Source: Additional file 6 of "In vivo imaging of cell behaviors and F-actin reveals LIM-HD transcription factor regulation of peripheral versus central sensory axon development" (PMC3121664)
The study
The authors film Rohon-Beard (RB) sensory neurons in the spinal cord of living, anaesthetised zebrafish embryos. Each RB neuron normally has ascending and descending central axons running lengthwise in the spinal cord, and one peripheral axon that leaves the cord for the skin. They ask how LIM-homeodomain (LIM-HD) transcription factors influence axon behaviour and filamentous actin (F-actin).

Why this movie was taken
It shows F-actin in an RB neuron with LIM-HD activity disrupted. The embryo was injected at the one-cell stage with mRNA for DN-CLIM, a dominant negative LIM cofactor, expressed ubiquitously. The grey signal is mCherry-UtrCH, the actin-binding domain of utrophin, which labels F-actin; it is expressed mosaically from the -3.1ngn1 element, so only some neurons are labelled. Single panel, confocal projection, dorsal-lateral view, anterior to the left. Images every 1.5 to 2 min for about 302 min, between 18 and 23 hours post-fertilization; printed clock 0 to 301 min. Scale bar 25 µm.

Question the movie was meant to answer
Where and when is F-actin found in an RB neuron when LIM-HD activity is disrupted, and how do its processes behave?

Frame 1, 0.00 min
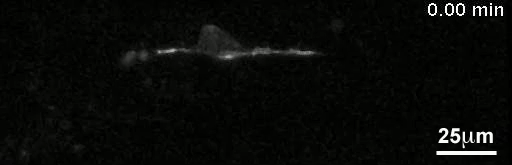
A single Rohon-Beard neuron sits in the dorsal spinal cord and has already begun its central projections. From the soma, about 18 µm across, one process runs anteriorly (ascending) and another reaches about 35 µm posteriorly (descending). Both lie along the cord's long axis, where RB central axons normally run together in a longitudinal bundle. An RB neuron normally also forms a peripheral axon, from the soma or a central axon, which leaves the cord and branches in the skin to sense touch. No such process is visible here yet.

LIM-HD factors such as Islet1 act in complexes with CLIM cofactors. DN-CLIM blocks that partnership, so the movie asks whether the neuron can still assemble and use F-actin to start and sustain each axon type. Because the mRNA was expressed throughout the embryo, neighbouring tissues may also contribute to any defect.

Utrophin-bound F-actin is faint in the soma but concentrated in patches along both central processes, with an especially intense one at the soma's ventral base. That patch could be a site preparing to protrude, or simply dense cortex where the descending axon emerges; one frame cannot tell. The actin-rich central processes suggest that LIM-HD disruption has not prevented central axon formation.

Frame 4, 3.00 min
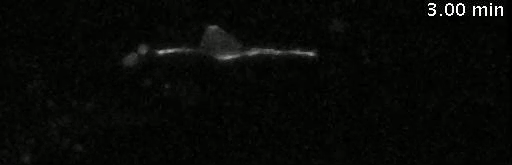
The neuron is remodelling the F-actin in its existing processes rather than starting a new one. The descending axon's faint leading tip draws back by about 3 µm, and its end becomes a compact, bright actin spot. A growth cone may be pulling in a filopodium while actin gathers at its tip. Such brief pauses or withdrawals are common in growth cones generally, so three minutes cannot show that LIM-HD disruption has caused a stall.

Behind the tip, the separate actin patches give way to a more continuous band, probably because filaments turn over and are redistributed within minutes. The intense patch at the soma's ventral base dims and stretches into the base of the descending axon without protruding. In other work the peripheral axon most often branches from a central axon close to the soma [PMC9596160], so this is where one would be expected to start; actin that comes and goes there could be cortex, axon shaft or an initiation site that has not yet fired. The ascending axon keeps its actin-rich segment with little change.

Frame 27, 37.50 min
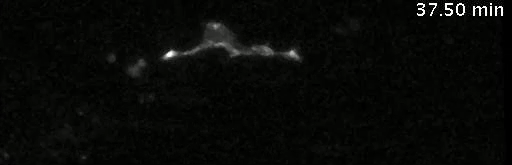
The neuron is concentrating F-actin at the ends of both central axons, but neither axon gains length. In the ascending axon, F-actin gathers from a long distal segment into a compact, intense tip, most clearly after 25 min. The descending tip advances and withdraws repeatedly, ending about 7 µm closer to the soma. This suggests growth cones that build actin without sustained advance, perhaps because retrograde flow or contraction offsets assembly. LIM-HD disruption might contribute, but ordinary pausing would look the same over this period.

The ventral actin patch briefly becomes compact again, then from about 20 min gives way to a continuous band beneath a narrowing soma. Where that band meets the descending axon, the neuron pushes out a short ventral spur, about 4 µm long at 30 min and almost gone by 33–35 min; a small dorsal-anterior spike on the soma comes and goes at the same time. The spur lies where a peripheral axon usually branches off, so it may be an initiation attempt that was not stabilised, though ordinary filopodia would look alike. The descending shaft forms a swelling with short projections, and a dorsal actin spot appears in the soma. No peripheral axon has emerged.

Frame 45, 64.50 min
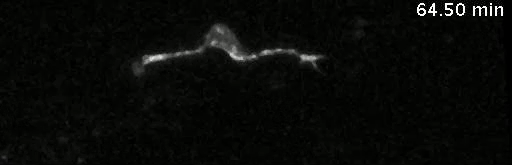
Both central axons now resume outgrowth: the ascending axon gains roughly 8 µm and the descending about 10 µm, mostly before 56 min. The earlier failure to lengthen was therefore a pause, not a lasting stall, and LIM-HD disruption has not blocked central extension.

The ascending growth cone first opens its compact actin tip into short projections, then sends a thin process ahead by 51 min. Its actin-rich region follows, probably as adhesion lets new filaments consolidate into advance. Its tip slows beside two faint round bodies that already lay ahead of it at the start of the movie, so they are probably other cells or fragments; contact might be slowing it. The descending growth cone ends forked, with a short ventral prong that looks like a filopodium exploring and is too brief to call a branch.

The descending shaft's swelling thins and loses its projections, while the soma's dorsal actin brightens around 51 min, then fades. Neither has yielded a peripheral axon, showing that F-actin can accumulate without lasting protrusion.

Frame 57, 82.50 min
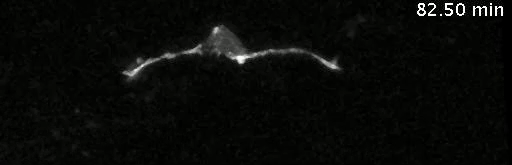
The neuron extends both central axons again, each by roughly 8 to 10 µm, and the descending one turns ventrally. Its growth cone loses the posterior fork while the ventral prong thickens. By 76 min F-actin has spread from a compact swelling into a tapered bundle along that path. The prong I called merely exploratory therefore seems to have set the direction of growth, perhaps because it adhered and was reinforced. A small dorsal spike on the shaft behind it disappears, so no branch is stabilised there.

The ascending axon grows past the faint bodies, ending in a small forked tip. The smaller body reappears just dorsal to the shaft by 82.5 min; since it was there before the axon arrived, it is a separate cell or fragment, and it did not stop growth.

The soma becomes peaked around a persistent dorsal actin spot, and by 82.5 min the ventral patch at the descending axon's base has again become compact, bulging slightly. The ventral patch is the likelier place for a peripheral axon to start, because RB axons normally emerge from the ventral side, but none emerges, while central outgrowth continues despite DN-CLIM.

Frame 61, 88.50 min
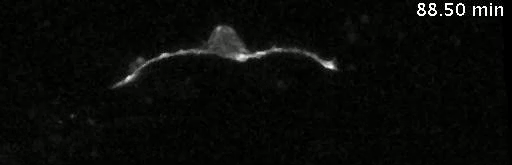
The ascending axon is choosing one path and advancing quickly, gaining roughly 7 µm as it turns ventrally. At 82.5 min its growth cone has an anterior prong and a fainter ventral one. The anterior prong collapses by 85.5 min while the ventral one lengthens, leaving a single tapered tip with a dense F-actin spot behind it. The favoured prong probably adhered and was reinforced, as seems to have happened in the descending axon earlier. The faint round body beside the shaft stays in place as the tip moves on, as expected of a separate cell or fragment.

The descending growth cone does not advance. Its dorsal prong shortens and F-actin condenses at the tip, so the two axons pause and grow independently.

The soma rounds from a peak into a dome, its dorsal actin spot dims by 88.5 min, and the ventral patch spreads into the descending axon's base. Neither site has produced a peripheral axon.

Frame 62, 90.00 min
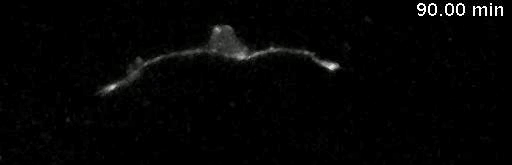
The ascending axon keeps moving ventrally along the path it selected, and its growth cone carries its F-actin focus forward. The tapered tip lies about 7 µm farther on, and the dense actin spot behind it has moved at least as far, while the soma stays in place, so this is real extension. Probably filaments disassemble behind while new ones assemble near the tip, with adhesion turning that assembly into advance. The rate is uncertain: such a step is very large for 1.5 min, and the background darkens abruptly at this frame, so the recording was probably adjusted here. A longer real interval or a shift of focus that brought the tip into view would explain the jump as well as a surge would, and the dimmer shaft does not show actin loss.

The smaller faint body still sits at the dorsal edge of the shaft, and the shaft looks broad where the larger body lay earlier, probably because the two overlap in projection.

The descending axon keeps its actin-rich tip with little net advance. The soma's dorsal spot persists, but no peripheral axon emerges.

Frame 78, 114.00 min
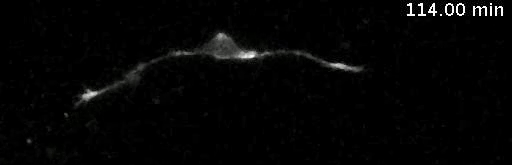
The neuron keeps lengthening both central axons, each by roughly 10 µm in 24 min.

The ascending growth cone works in cycles. It splays into two prongs by 97.5 min, then condenses F-actin into a blunt tip and pauses around 102 min. It tapers and advances by 106.5 min, then splays again without gaining ground at 114 min. It is probably sampling alternative adhesions between steps. The descending axon advances more steadily: a thin process leads and its dense actin lags, then stretches into a tapered bundle as the dorsal prong disappears.

The faint bodies are hidden against the ascending shaft, which looks swollen and dim there; overlap of the bodies with the axon explains this better than local growth of the shaft.

The soma's dorsal side forms two corners, then one peak, perhaps under changing cortical tension or from neighbouring cells. The ventral patch intensifies strongly from 106.5 min at the descending axon's base, close to where a peripheral axon would usually start, but none emerges.

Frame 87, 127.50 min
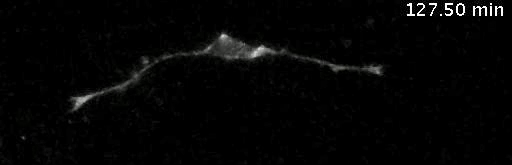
The soma is changing shape toward its descending axon while that axon grows faster than the ascending one. Between 115.5 and 118.5 min the soma's posterior side broadens over the former axon base, and the intense F-actin patch there disperses. It then tapers, and by 127.5 min a bright, slanting patch has re-formed farther posteriorly, with a small dorsal bulge. Cortical actomyosin may be contracting and reassembling where soma meets axon, although neighbouring cells could be deforming it. The patch is therefore a shifting posterior junction rather than a fixed ventral site; it has not become a peripheral axon.

The descending axon gains roughly 9 µm, mostly by 118.5 min. Its long F-actin bundle dims, leaving a small stationary node, perhaps an old adhesion, while a splayed growth cone forms ahead.

The ascending tip reaches forward by 123 min, then partly withdraws and splays, netting only 2 to 3 µm. Its shaft's apparent swelling thins, and a small round body stands out just dorsal to it, where one lay at 82.5 min; it is more likely a cell or fragment beside the axon than a branch.

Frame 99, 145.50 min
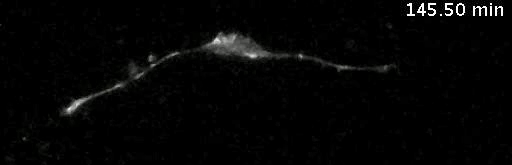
The neuron's soma puts out short-lived bulges on its anterior side while F-actin leaves the posterior junction. By 133.5 min the posterior patch spreads into a rim and a ventral bulge appears near the ascending axon. It becomes compact and bright by 139.5 min, when a swelling forms in the axon base. That swelling rounds up by 142.5 min, and both are gone at 145.5 min, leaving a smooth, tapered soma. Shifting cortical contraction may be squeezing cytoplasm into blebs that F-actin then reinforces and retracts. The final loss, however, comes in a single step in which the whole soma outline shifts and the descending growth cone dims, so a small movement or focus change may contribute. Dorsal actin spreads into several spots and a ventral-posterior patch re-forms, but no peripheral axon emerges.

Both central axons gain roughly 5 µm. The ascending growth cone merges its prongs, condenses its actin by 139.5 min, then advances, repeating its earlier cycle. The descending axon sends out a thin tip by 139.5 min, then slows as its growth cone thins and dims. From about 136 min two faint bodies, one small and one larger, lie clear of the ascending shaft on its dorsal side, so the earlier swelling was overlap.

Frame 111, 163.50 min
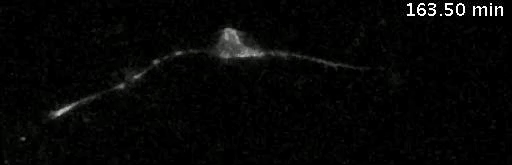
The neuron is drawing its soma up from an elongated, tapered body into a tall dorsal peak while F-actin reorganises along its base. By 154.5 min the compact posterior patch has spread into a band running into the descending axon. A short spike at the soma's anterior-ventral corner then rounds into a bulge by 157.5 min and is largely absorbed. The soma's anterior end pulls in, leaving a thin ascending axon base, and an actin-rich dorsal cap rises by 163.5 min. Cortical contraction may be driving this, although neighbouring cells could be squeezing the soma. The cap is broad and a finer dorsal prong beside it disappears, so no peripheral axon has formed.

The ascending axon gains about 5 µm in two steps, one by 148.5 min and one around 159–160.5 min, as its growth cone narrows into a tapered actin bundle. The small body beside its shaft comes to overlie it and now looks like a bead. The descending tip probes ventrally at 157.5–160.5 min, then almost vanishes. It may be withdrawing or losing F-actin, but the dimmer frame or a shift out of focus could also hide it.

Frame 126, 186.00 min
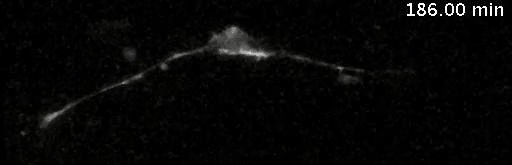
The neuron keeps its descending growth cone nearly in place while a second, actin-rich growth cone appears beside that axon and moves the other way, toward the soma. The descending tip reappears as a faint, splayed sheet, ending only a few µm beyond where it stood at 160.5 min, so its near-disappearance was probably low F-actin or focus rather than lasting withdrawal. From about 171 min the splayed material separates into two parts. One stays at the descending tip. The other, at first roughly 15 µm distal to a stationary actin node on the shaft, slides anteriorly along the ventral side and lies beneath that node by 186 min. It therefore arrives from farther posterior rather than budding from the node: either a neighbour's axon that met this growth cone, or one limb of a split growth cone turning back.

The soma relaxes from a peak into a dome. At 165–166.5 min an F-actin arc crosses its dorsal-posterior side with fainter material bulging beyond it, resembling a bleb lifting off the cortex; by 171 min only a compact dorsal spot remains. F-actin along the posterior-ventral base breaks into patches at 178.5–181.5 min, then re-forms as an intense band. Neither site yields a peripheral axon.

The ascending axon gains about 5 µm. The small body passes to its ventral side and the larger one stays dorsal, both separate from the shaft.

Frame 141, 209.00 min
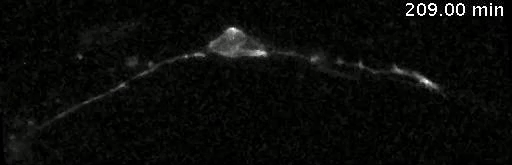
The neuron is extending both central axons while the second growth cone beside the descending axon keeps moving anteriorly. From 190.5 min its compact, actin-rich tip advances roughly 12 µm toward the soma, drawing a thin shaft behind it parallel to the descending axon. Surviving over 20 min, unlike earlier prongs, it is probably adhering along this axon. At 209 min its shaft can be followed about 30 µm past the node it lay beneath at 186 min, so it did not sprout there and probably belongs to a neighbour growing in from behind. It stays lengthwise in the cord, so it is not evidently a peripheral axon.

The ascending axon gains roughly 9 µm; its growth cone loses the compact actin tip by 196.5 min and advances as a broad, diffuse structure. The descending axon ends roughly 15 µm farther on. Its tip fades at 205.5 min, then appears as an intense actin bundle at 209 min. The whole view changes then, so refocusing probably revealed the bundle and part of this gain, and I cannot call it sudden assembly.

At the soma, posterior-ventral F-actin condenses into a spot by 201–205.5 min, and the dorsal cap brightens. Small spikes vanish; no peripheral axon emerges.

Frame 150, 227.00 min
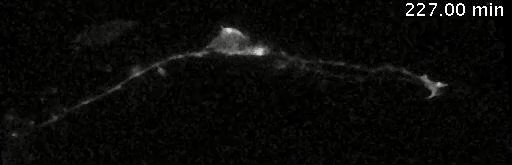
The descending growth cone stops advancing and reorganises its F-actin. Its tapered actin bundle condenses into an intense spot by 215 min, then opens by 221 min into short anterior, posterior and ventral prongs, still present at 227 min. With almost no net gain, it is probably pausing to sample new adhesions, as the ascending growth cone did earlier.

Meanwhile the process beside the descending shaft keeps growing toward the soma. Its diffuse actin-rich tip advances roughly 10 µm, then spreads and dims. Its shaft runs separately beneath the descending axon as far back as the paused growth cone, beyond the point this axon had reached when the process first appeared. It is therefore most likely the ascending axon of a more posterior neuron growing along this one, as RB central axons are known to fasciculate [PMC9596160]; its cell of origin is not in view, so a branch cannot be fully excluded.

The soma's dorsal actin broadens from a peak into a cap, while its posterior side hollows above the bright junction. From 221 min faint material bulges there, perhaps a bleb, but no peripheral axon emerges. The small round body again lies just ventral to the ascending shaft. The ascending tip now lies at the edge of view, so its growth cannot be measured.

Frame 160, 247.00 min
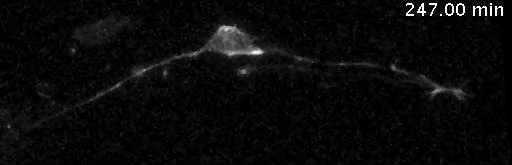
The descending growth cone leaves its pause by committing to its posterior prong. Its F-actin draws into a triangular cone by 233 min and a compact ventral spot at 237 min. The posterior prong then lengthens through 243 min and splays at 247 min, a net gain of roughly 8 µm. Actin also remains at the old position, perhaps an adhesion holding while new filaments assemble ahead. A short dorsal spike on the shaft behind, clear from 237 min, lasts about 10 min and could be an early branch.

The neighbouring process speeds up, gaining roughly 15 µm. Its diffuse tip condenses into a compact actin spot by 241 min and passes ventral to the soma without visibly joining it. It still runs lengthwise and its shaft stays separate from the descending axon, as expected of another neuron's ascending axon rather than of this neuron's peripheral axon.

The soma's faint posterior bulge has gone by 247 min, while its dorsal cap and bright posterior junction persist. No peripheral axon emerges, so local actin enrichment alone is still not enough.

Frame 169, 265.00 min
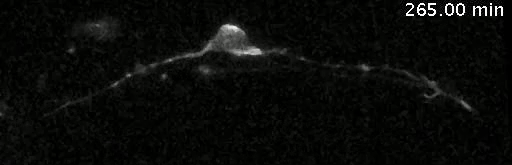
The descending axon turns its splayed growth cone into a single leading tip, while the neuron leaves its older prong behind. The posterior prong narrows by 257 min, bends ventrally at 259–261 min, and ends as a short, dense F-actin rod, a gain of roughly 7 µm. The former growth-cone site keeps its ventral prong, which curls into a hook by 265 min. Local adhesion probably preserves it; it could become a branch but is not lengthening. The dorsal spike behind it has shrunk away by 257 min, so it was not a stable branch.

The neighbouring process gains another 15 µm or so, its tip alternately spreading and condensing as it passes beneath the soma toward the ascending axon's base. It still runs lengthwise and shows no junction with this soma.

The soma rounds up as its F-actin polarises into a dorsal cap and a posterior-ventral wedge, probably through cortical contraction. Neither yields a peripheral axon. The ascending axon's distal stretch fades by 265 min; focus or dimming could explain this as well as withdrawal.

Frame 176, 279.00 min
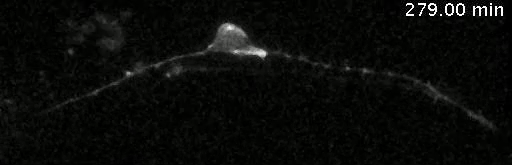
The descending axon resumes fast outgrowth while the neuron abandons its older side prong. Its tip holds nearly still until 269 min, then gains roughly 12 µm, and the dense F-actin rod loosens into a longer, dimmer bundle. Its actin is probably being spread through an advancing growth cone rather than stored at a paused one. The hooked ventral prong frays and is nearly gone by 275 min, so it was not a stable branch.

The neighbouring process advances another 14 µm or so anteriorly, its diffuse tip ending beside the small body ventral to the ascending axon. It runs beneath that axon without visibly joining it, as a second central axon would.

The ascending axon's distal stretch is clear again, so its fading at 265 min was not lasting withdrawal.

In the soma, the dorsal actin cap narrows to a spot and the posterior wedge stretches into the descending axon's base. A ventral spike there at 267–269 min disappears, so F-actin supports brief protrusion without a peripheral axon emerging.

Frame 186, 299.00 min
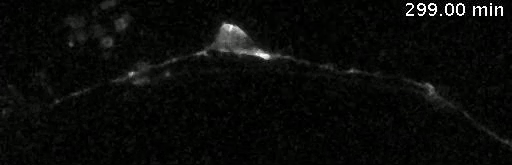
The descending axon keeps extending while the neuron leaves dense F-actin at an old growth-cone site. Its tip gains about 8 µm before reaching the edge of view at about 289 min, so later growth cannot be measured. At the bend behind it, a diffuse actin streak condenses into a compact node by 293 min, probably local contraction or a persisting adhesion; no branch grows from it.

The neighbouring process advances roughly 16 µm. Its diffuse tip passes the small body, which stays behind and so is not part of the moving growth cone, and by 299 min lies against the ascending axon's stable actin spot. This looks like joining a central bundle, which RB axons normally do, though overlap in projection is possible.

The soma sharpens from dome to peak, with F-actin strongest dorsally and at the descending axon's base. By 299 min, with DN-CLIM present, this neuron has sustained central growth and dynamic actin, but no visible peripheral axon; without a control in this movie, one cell cannot establish the cause.

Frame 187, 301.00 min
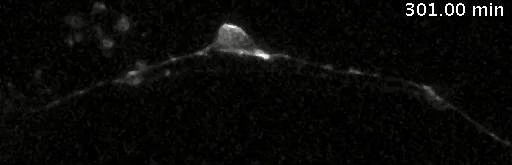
The neighbouring process is still growing anteriorly along the ascending axon in this last interval. Its diffuse, F-actin-rich tip advances roughly 3 µm and rounds up directly beneath the axon's actin spot, which stays in place but flattens. The tip is probably adhering to the ascending axon as it joins the central bundle, but overlap in projection cannot be excluded.

The soma relaxes from a peak to a rounded dome, with F-actin along its dorsal rim and the bright posterior junction unchanged, another small cycle of cortical remodelling. On the descending axon, the node at the old growth-cone site stretches along the shaft without branching.

The movie ends with F-actin still dynamic in the soma and central axons of this DN-CLIM neuron, but no peripheral axon visible over five hours. That is consistent with a selective peripheral defect, though it needs control neurons to confirm it.

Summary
An RB neuron grows by assembling F-actin at its axon tips and turning some protrusions into lasting advance, probably through adhesion. This DN-CLIM neuron has both central axons at 0 min, and they stall until about 37 min. From then on they extend in cycles: growth cones splay into prongs, condense their actin, then advance along one prong, as at 82–88 min in the ascending axon and 221–247 min in the descending one. The two axons pause independently, and each reaches the edge of view (about 227 and 289 min).

The soma keeps remodelling between dome, peak and tapered shapes. Actin flickers in its dorsal cortex and recurs at the base of the descending axon. Short spurs, bulges and spikes form at the soma and are lost, for example at 27–33, 133–145 and 267–269 min.

From about 171 min a second growth cone, most likely a more posterior neighbour's ascending axon, grows anteriorly beside the descending axon, passes beneath the soma and meets the ascending axon by 299 min. No peripheral axon becomes visible.

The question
The movie answers this partly. It shows where F-actin is: in growth cones (88.5, 145.5, 247 min), in patches along the shafts, in the dorsal soma cortex and at the descending axon's base (247, 301 min). Actin in growth cones shifts within minutes and accompanies both pausing and advance. Central axons extend well; side protrusions and soma bulges mostly vanish, and no peripheral axon is visible by 301 min. Actin accumulation alone therefore did not produce one here. In the study's wild-type F-actin movie (Additional file 3), actin-rich ventral protrusions near the descending axon's base persist from about 76 min and a long peripheral axon has formed by about 200 min.

This movie cannot show that LIM-HD disruption is the cause. It has one neuron, no control of its own, ubiquitous DN-CLIM and a projection that could hide a faint process.

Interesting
F-actin repeatedly re-forms at the descending axon's base, with no matching lasting focus at the ascending base. Peripheral axons most often branch from a central axon near the soma [PMC9596160], and the wild-type neuron starts its own close to this spot. Here the site makes a spur of about 4 µm at 30 min, a small bulge at 82.5 min and a spike at 267–269 min, all lost. It may be an initiation site that assembles actin but cannot stabilise a protrusion; contractile cortex is the alternative. I am confident of the recurrence but unsure of its role. Counting protrusions there and their lifetimes in control and DN-CLIM neurons, with a myosin reporter, would test it.

The neighbouring process advances about 45 µm from 247 to 301 min. It outpaces the descending axon only modestly over the shared window (about 0.8 against 0.6 µm/min, 247–287 min), though that axon averaged less than half its rate earlier. Fasciculation on existing axons might help it. Its growth cone arrives from beyond the shaft it later runs along and its shaft stays separate, so I think it is a neighbour's axon; in another DN-CLIM movie of the study (Additional file 4) a dimmer neighbour's axon grows beneath a labelled soma in the same way. Labelling single cells in different colours would settle it.

The descending axon leaves actin nodes at old growth-cone sites, as at 301 min. These may be adhesions or latent branch points. I am moderately sure they persist, but saw no lasting branch from one. Adhesion and microtubule reporters, with longer imaging, could distinguish these.

